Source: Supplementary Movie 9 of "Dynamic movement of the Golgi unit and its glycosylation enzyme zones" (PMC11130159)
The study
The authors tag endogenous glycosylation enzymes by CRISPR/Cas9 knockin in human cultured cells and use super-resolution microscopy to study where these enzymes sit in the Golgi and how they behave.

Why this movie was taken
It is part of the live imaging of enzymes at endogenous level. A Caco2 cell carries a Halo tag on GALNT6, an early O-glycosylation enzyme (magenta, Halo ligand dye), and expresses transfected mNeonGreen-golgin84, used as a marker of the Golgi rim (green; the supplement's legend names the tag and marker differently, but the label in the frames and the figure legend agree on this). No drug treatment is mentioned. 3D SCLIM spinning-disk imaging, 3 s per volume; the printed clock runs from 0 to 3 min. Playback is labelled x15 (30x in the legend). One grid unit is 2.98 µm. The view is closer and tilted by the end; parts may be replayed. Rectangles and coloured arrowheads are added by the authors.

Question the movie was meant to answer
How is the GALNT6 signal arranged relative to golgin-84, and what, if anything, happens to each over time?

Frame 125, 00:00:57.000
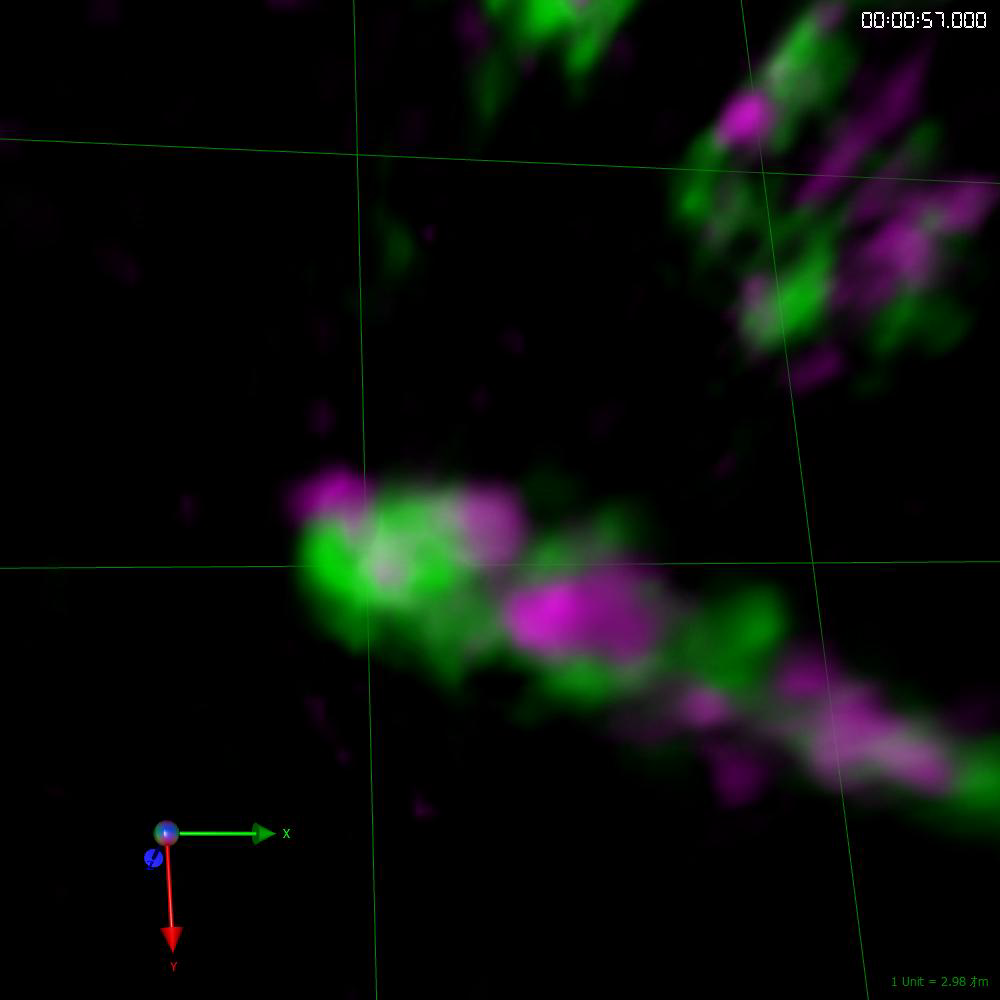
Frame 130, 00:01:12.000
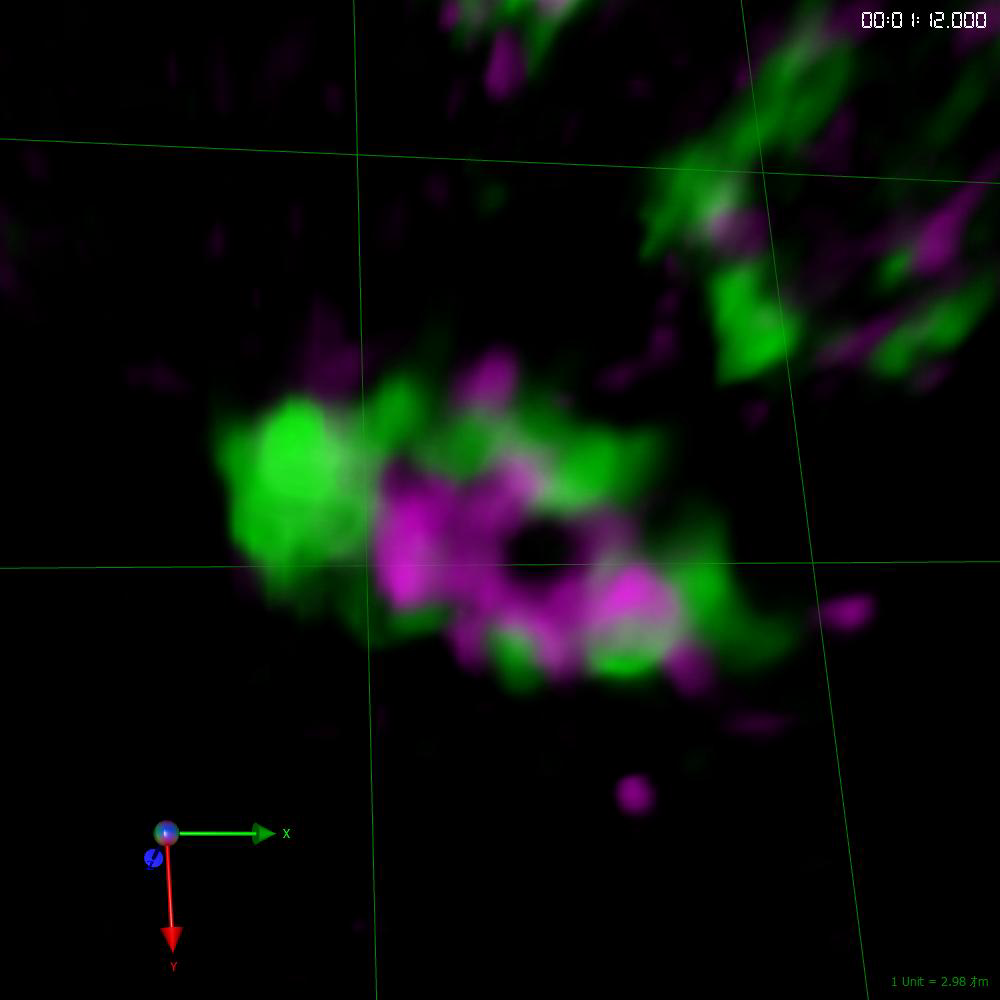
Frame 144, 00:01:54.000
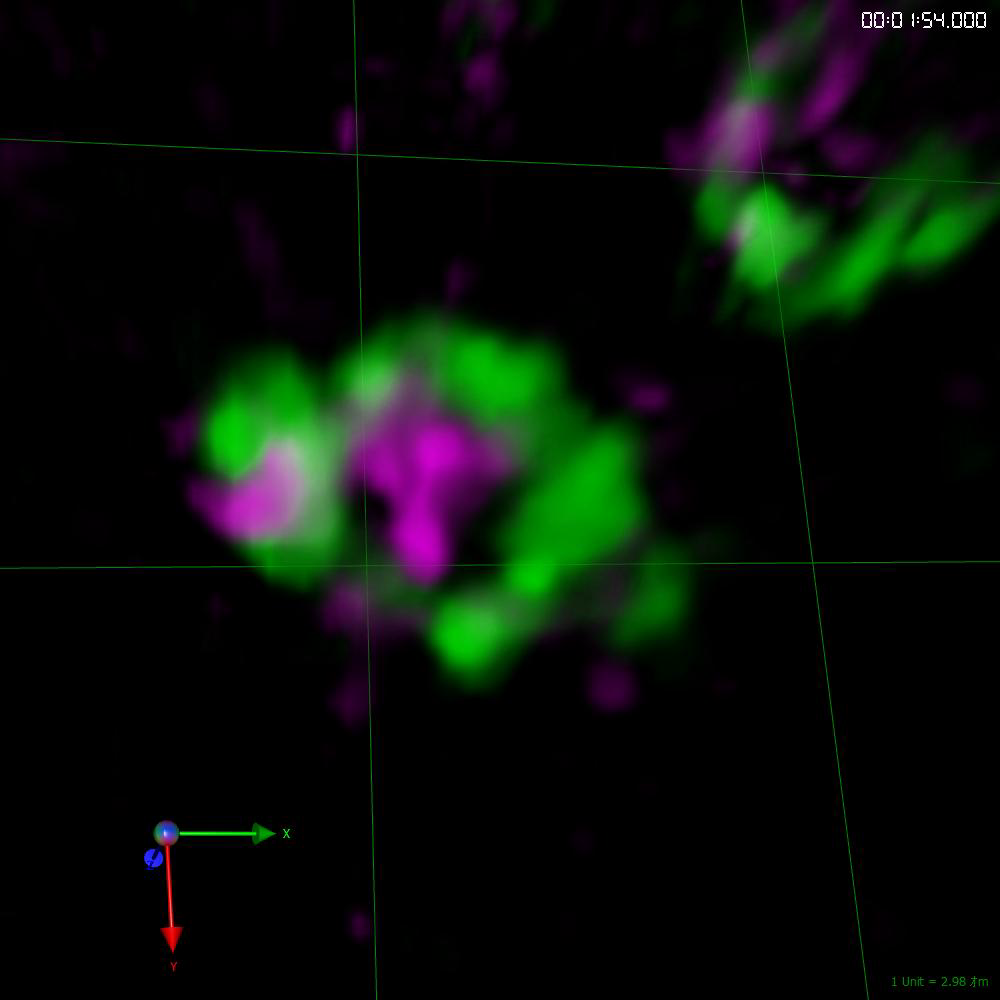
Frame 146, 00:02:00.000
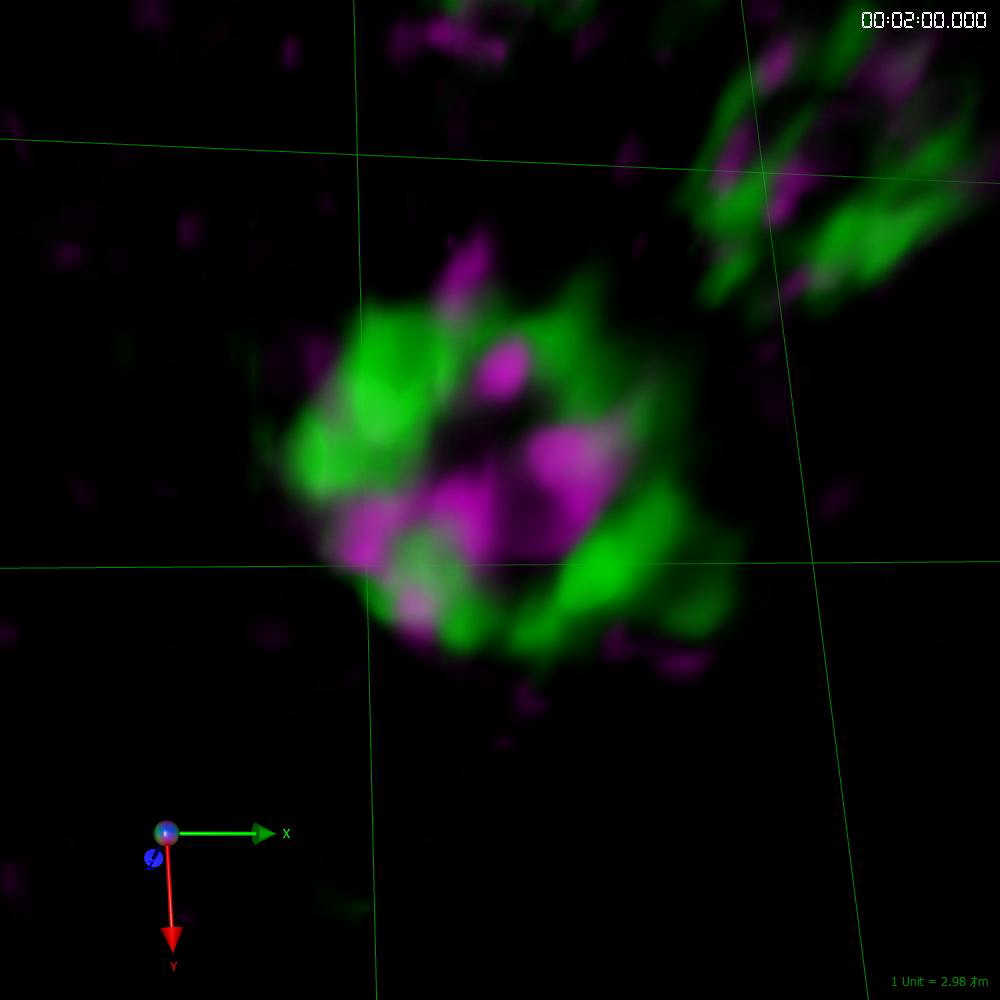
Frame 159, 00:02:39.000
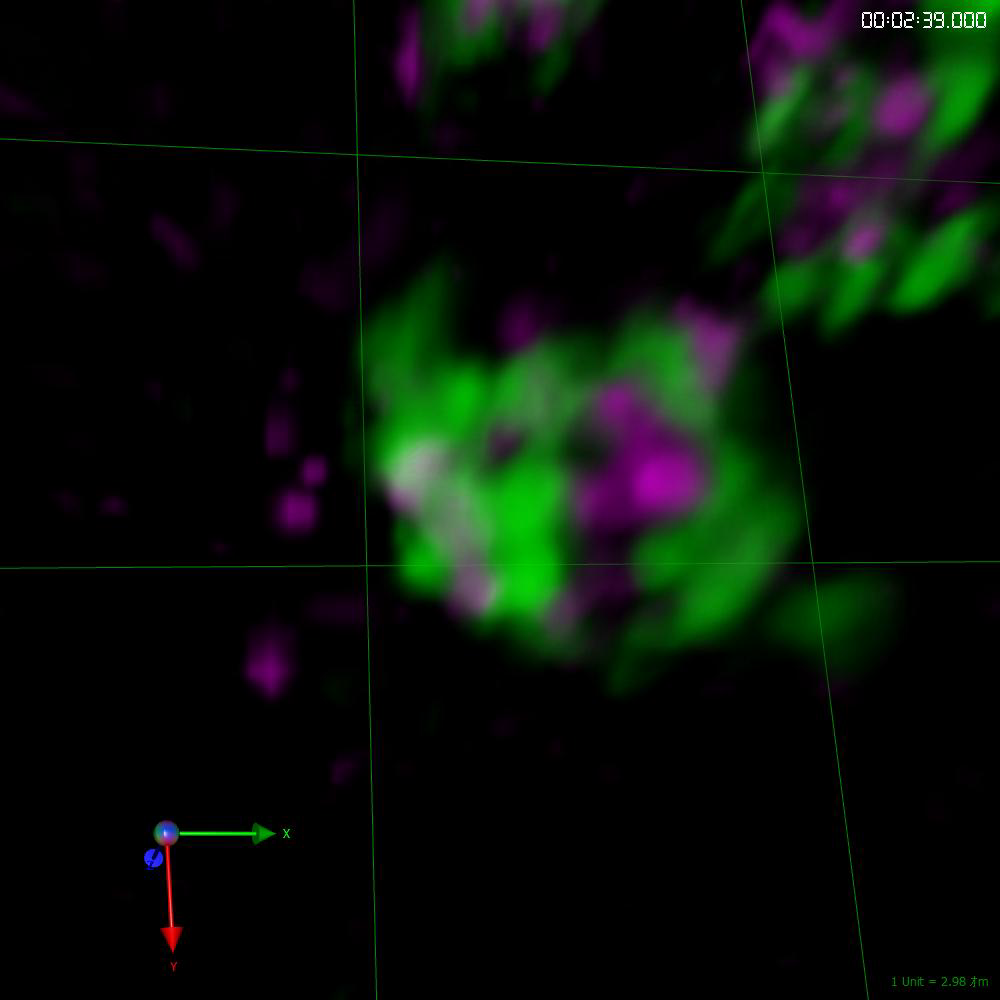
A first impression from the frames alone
GALNT6 signal dips and recovers within 3-6 s while golgin-84 changes much less. Seen: GALNT6 in the unit falls to less than half at 1:45 and to little more than half at 2:09, then returns within one or two volumes. Golgin-84 falls less the first time and is unchanged the second. Bleaching, synthesis and permanent export cannot reverse this fast. Inference: enzyme may spread below the display threshold and then re-concentrate, suggesting a dispersed/condensed switch in the enzyme zone. Otherwise the enzyme zone, but not the rim, turns out of the well-resolved direction. A channel-specific exposure, focus or deconvolution fault would look the same.

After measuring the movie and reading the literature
Enzyme flicker in one Golgi unit: probably noise
The Golgi enzyme signal in one small unit really drops and returns within seconds in the displayed movie, but such drops are about as common as chance flicker of a dim, heavily processed signal would give, so they are not evidence that the enzyme spreads out and gathers again.

GALNT6 starts O-glycosylation in the Golgi, and golgin-84 marks the rim of each Golgi unit. The first reader saw GALNT6 in one oval unit fall and return within seconds while the rim changed less, and suggested a dispersed/condensed switch.

What would decide the cause, raw photons summed per unit in 3D, is not available, so cause is inferred from display values.

The two dips are in the pixels. At 1:45 GALNT6 is 0.43 of its value two volumes earlier; at 2:09 it is 0.59 of the volume before. Golgin-84 is 0.73 and 1.22 of its neighbours. The wide pass shows both dips but renders the same volumes.

They are ordinary for this unit. It falls below 0.75 of its running median in 5 to 7 of 61 volumes, depending on the mask, and also jumps to 1.5. Successive volumes are uncorrelated. Its halves vary nearly independently (r 0.02 to 0.14), and independently shuffled halves give as many dips by chance: 6 observed against 4.0 (p=0.19), or 5 against 2.9 (p=0.14). This test could see seven shared dips but hardly two, and at 2:09 both halves did fall. Isolated whole-unit dips are thus not excluded, only unneeded.

Flicker falls with brightness. In Movie 12, another GALNT6 cell, 3 of 3 dim structures vary by 14-17% and 3 of 3 bright ones by 2-7%. In the oval unit variation rises from 0.14 to 0.21 as signal fades. Volumes were median filtered, inverse filtered and shown in opacity mode. Simulated constant units flicker similarly near a thousand photons, under assumed settings. Blinking of weak deconvolved structures is already in print (PMC5553083).

Some results go against pure noise. In other units the halves are mildly to clearly correlated, and one Movie 12 ring dips more than chance (3 against 0.8, p=0.04). Focus, shape or real change may add a shared part. At 1:45 the oval unit is at its most elongated and golgin-84 falls too, so shape probably contributes; at 2:09 it does not.

A channel-wide fault is unlikely (whole field 0.97 and 0.94), though two of four other regions are also low at 2:09. Export and return is unlikely given slow FRAP. Spreading is not seen in faint or surrounding light, but light below display is lost.

The paper reports rapid GALNT6 movement, with no whole-unit intensity over time. I put noise amplified by processing at about 70% as main cause, shape or focus at 20%, and a switch at about 4%. All of this concerns one unit in one cell.

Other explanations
1. Rotation, focus or shape change of the unit: about 20% as main cause, and a likely contributor at 1:45, when the unit is at its most elongated (axis ratio 0.30) and golgin-84 also falls (0.68-0.85). Not for 2:09 (axis ratio 0.55, golgin-84 up). GALNT6 does not track axis ratio over 61 volumes (rho -0.02) but weakly tracks area (rho 0.26, p=0.04).
2. Dispersed/condensed enzyme switch: about 4%. For: peak brightness falls in the dips, and both halves fall at 2:09. Against: faint light (<40 grey levels) rises only to 1.12 and 1.04 while bright light falls to 0.52 and 0.57; surrounding magenta does not track the unit (rho -0.02); dip number fits chance. Over all 61 volumes faint light is weakly anticorrelated with the total (rho -0.33, p=0.009), which spreading would give but thresholded noise also gives. Light below display is lost, so conservation is untested.
3. Exit and return: about 1%. The paper's FRAP shows isolated units still near 0.1 of their GALNT6 minutes after bleaching (Fig. 7c).
4. Whole-channel fault: under 5%. Whole-field GALNT6 is 0.97 and 0.94; at 1:45 the other four regions are 0.87-1.07, at 2:09 0.80-1.00. Against me: 2 of 4 other regions are also low at 2:09 (0.80, 0.81).
5. Green occluding magenta in opacity rendering: minor. Residuals weakly anticorrelated (rho -0.26, p=0.045); magenta dimmer under bright green (127 v 181), which anatomy would also give.

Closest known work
PMC5553083 (opened) is the nearest: in very weak deconvolved 4D confocal data, structures 'blink because a given structure is erased in some movie frames but not in others', and such movies 'cannot be productively analyzed'. Same: weak, deconvolved 4D data that blink. Differs: Huygens, yeast, no prefilter; here Volocity inverse filter after a median filter. Nothing new is left beyond another likely case of this.
PMC11130159 (source, opened): rapid zone movement, slow GALNT6 FRAP; no whole-unit dips.
PMC11228276 (opened in part): newer SCLIM with single photon counting and noise elimination; no dispersal switch in the passages read.
PMC7589415 (abstract only): overexpressed golgins form condensates; golgins, not GALNT6.
PMC8727025 (abstract only): Src drives GALNTs from Golgi to ER in carriers; not reversible dips in seconds.

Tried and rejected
Global acquisition fault: not supported by whole field. Enzyme spreading around or faintly within the unit: not seen. Halves test in other units with automatic segmentation: not usable for Movie 9 top-left and right and Movie 12 top ring, where the mask area jumps (area SD 0.12-0.20) and r is 0.30-0.57; repeated with fixed boxes, whose mixed result is reported. My first conclusion that halves independence rules out any whole-unit dip was too strong and has been narrowed. Brightness v area regression over tiles: unstable, collinear, only the rank relation (rho -0.61 to -0.77) kept. FRAP Movie 14 stability and additive-display test: inconclusive. Several faint Movie 11 regions are dominated by the overlaid grid.

